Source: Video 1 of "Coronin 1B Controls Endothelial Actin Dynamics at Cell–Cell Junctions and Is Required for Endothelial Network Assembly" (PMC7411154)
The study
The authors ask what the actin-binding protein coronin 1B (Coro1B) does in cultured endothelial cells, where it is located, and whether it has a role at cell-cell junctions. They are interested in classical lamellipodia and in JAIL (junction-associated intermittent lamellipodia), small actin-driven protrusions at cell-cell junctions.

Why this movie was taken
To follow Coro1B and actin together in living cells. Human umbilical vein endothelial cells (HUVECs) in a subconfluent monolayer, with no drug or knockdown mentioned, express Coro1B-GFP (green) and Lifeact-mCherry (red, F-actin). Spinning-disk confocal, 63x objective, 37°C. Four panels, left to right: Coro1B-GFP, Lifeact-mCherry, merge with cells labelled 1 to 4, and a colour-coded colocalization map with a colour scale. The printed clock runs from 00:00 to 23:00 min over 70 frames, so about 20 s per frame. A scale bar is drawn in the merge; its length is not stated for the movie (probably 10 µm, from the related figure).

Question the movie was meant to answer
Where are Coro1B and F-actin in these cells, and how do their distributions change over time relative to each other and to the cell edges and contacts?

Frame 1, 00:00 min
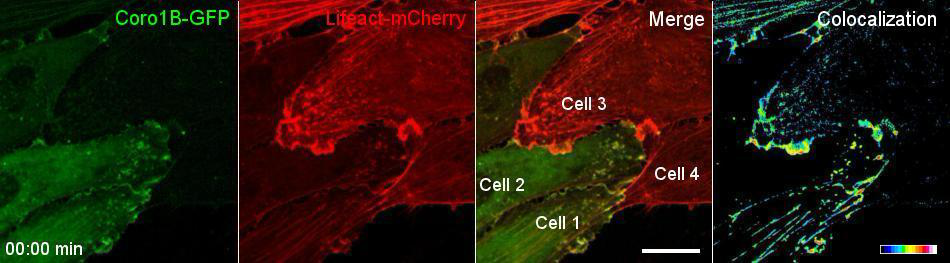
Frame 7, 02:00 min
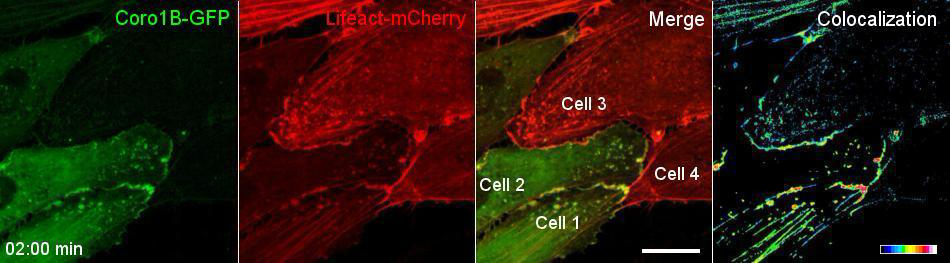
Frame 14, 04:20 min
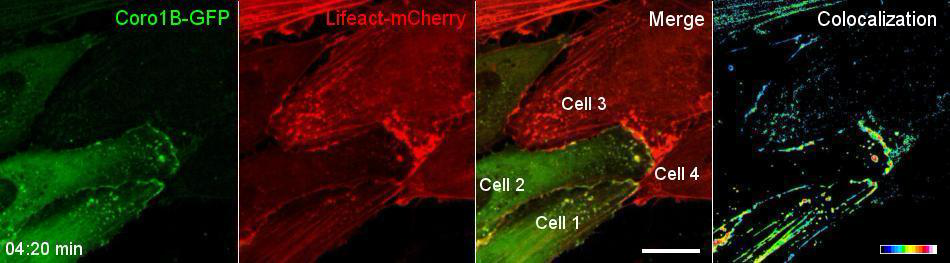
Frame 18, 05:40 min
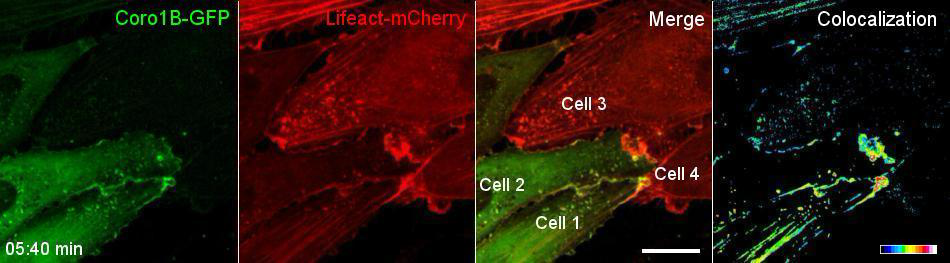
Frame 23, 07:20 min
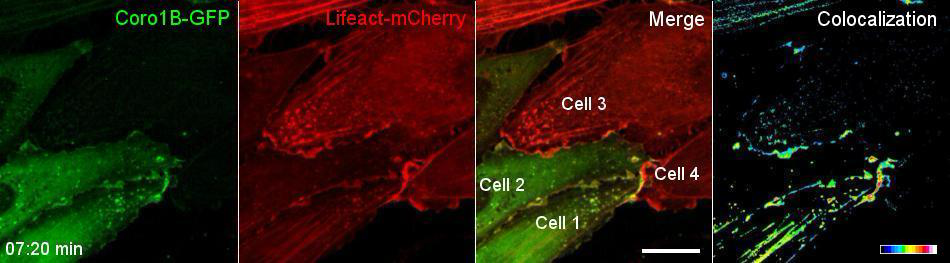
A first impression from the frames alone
A long-lived Coro1B-actin spot reverses direction when it passes from cell 2's tip to cell 1's edge. Seen: one compact overlapping spot can be followed throughout. It is almost stationary from about 06:20 to 14:20 although cell 2 withdraws around it, drifts in cell 2's direction of withdrawal from about 14:20 to 17:20, then from about 18:20 moves back in cell 1's direction of advance while its overlap rises to the top of the scale. The notes report its persistence and its final place on cell 1, but not the stationary phase and reversal. Inference: the motion fits a substrate-linked or junction-linked focus that is dragged by cell 2 and then held by cell 1. Candidates are a two-sided junction remnant, a piece of cell 2 left on or taken up by cell 1, or an adhesion-associated actin focus. Transfer of material is not shown.

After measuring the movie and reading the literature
Actin spot changes direction between two cells
In one movie, a small bright spot of actin and coronin 1B at the tip of one retreating blood-vessel cell stays put, is drawn back with that cell, and then, just as the cell leaves and its neighbour arrives, moves the other way along the neighbour's edge and brightens; who owns the spot is not shown.

When two endothelial cells part, what becomes of the actin at their last contact? This is one event in one movie, and the decisive tests are missing: no colour, membrane, junction or integrin marker tells which cell owns the spot or what it is. A test of whether it rides on cell 1's rim gave no clear support.

The motion itself is real. A bright Coro1B/F-actin spot at cell 2's tip can be followed in 70 of 70 frames, by hand-seeded tracking and by an independent linker; ordinary puncta last a few frames and fixed dots drift at most 2.5 px. From 06:00 to 12:40 it hardly moves while cell 2 draws back. From about 13:00 it moves with cell 2's withdrawal at 1.2 px per frame. After a pause in frames 50-55 it moves the other way at about 1 px per frame. The turn falls within one or two frames of cell 2's edge passing the spot and cell 1's rim reaching it.

It then brightens in both channels. A control on cell 1's rim shows that part of this is overlap: the rise left is about 1.4-1.8 fold, and only back to about the spot's early brightness. Overlap of the two labels was just as high early on.

I favour a contact or adhesion remnant of cell 2 that cell 1 captures and builds on (about 42%). A new focus made by cell 1 at the touched site is a serious rival (30%): in frames 54-56 other rim peaks are as bright as the spot, so identity rests on position. Recoil of a tethered remnant (12%) fits its return to within about 2 px of its old site and the slower texture beneath it. Uptake is less likely, as the spot stays on the rim. A mature focal adhesion fits poorly, since the paper finds Coro1B absent there.

The paper's passages on this movie do not mention the spot. Figure 2A shows it unmarked in cell 2 and shows nothing after the handover; Supplementary Figure 2 shows the other movie. The nearest work describes HUVEC junction structures that form as a border retracts and vanish when a border re-extends. What is left as new is a Coro1B/actin spot that outlasts the departing cell and reverses on its neighbour's edge. Video 2 cannot test it.

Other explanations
1. Contact-induced new focus in cell 1 at the touched site, while cell 2's spot fades unseen: about 30%. For: brightening in both channels and equally bright rim peaks nearby in frames 54-56. Against: a separate maximum persists through frames 53-57 within about 2 px of the tracked position, without dimming. Random coincidence is not a strong argument: other peaks of 170 or more occurred in 8 of 41 frames, and 18 peaks of 120 or more in frames 40-57.

2. Elastic recoil or relaxation of a tethered remnant: about 12%. For: it returns to within about 2 px of its old site and slows (1.23 then 0.79 px/frame); texture under it moves more slowly. Against: takes about 4 min, and its late y motion follows the rim upward by eye.

3. Uptake of a piece of cell 2 by cell 1: about 10%. For: known in HUVECs, with F-actin association and cytosolic cargo. Against: stays on the rim to frame 70.

4. Cell 1 owned it throughout, through a process under cell 2: about 5%. Against: the sharper published stills place it in cell 2, apart from cell 1. One plane only, so not excluded.

5. Drift, display or tracking artefact: about 1%.

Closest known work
Nearest: PMC2845098 (opened), HUVEC discontinuous adherens junctions. They form as one border retracts, with both cells overlying the structure, and vanish when a border extends back over it. Same: retracting border, shared structure, advancing border covers it. Left as new: a Coro1B/F-actin spot that outlasts cell 2's departure and reverses direction on the neighbour's edge.

PMC3946293 (opened): VE-cadherin trans-endocytosis between HUVECs, F-actin linked, cytosolic cargo. Differs: vesicles pulled inward; here the spot stays on the rim.

PMC4947187 (opened): focal adherens junctions move towards the cell that pulls away. Differs: the passages read describe no release and reversal.

PMC6119192 (opened): zebrafish junction-based lamellipodia pull the old junction forward. Differs: no departing partner in the passages read.

Search results only, not opened: PMC9786993, PMC11473597 (migrasomes), PMC5738342 (JAIL).

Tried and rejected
Stage drift: at most 2.5 px. Repeated frames: none, differences 5.6 or more. Saturation: spot peak about 220 or less. Display gain: fixed dot dims while the spot brightens. Swapped identity: track kept at a 4 px gate, and at 3 px across the handover. My first claim of a doubling with at least half new material: withdrawn after the rim control. My claim that the spot moves with cell 1's texture: weakened, half the speed and unclear rim motion. My rarity argument against coincidence: weakened. Late overlap as special: rejected. Red tracking of the fixed dot and automatic cell 1 rim fits failed and were not used; cell 2 edge fits from 34 to 54 are incomplete.

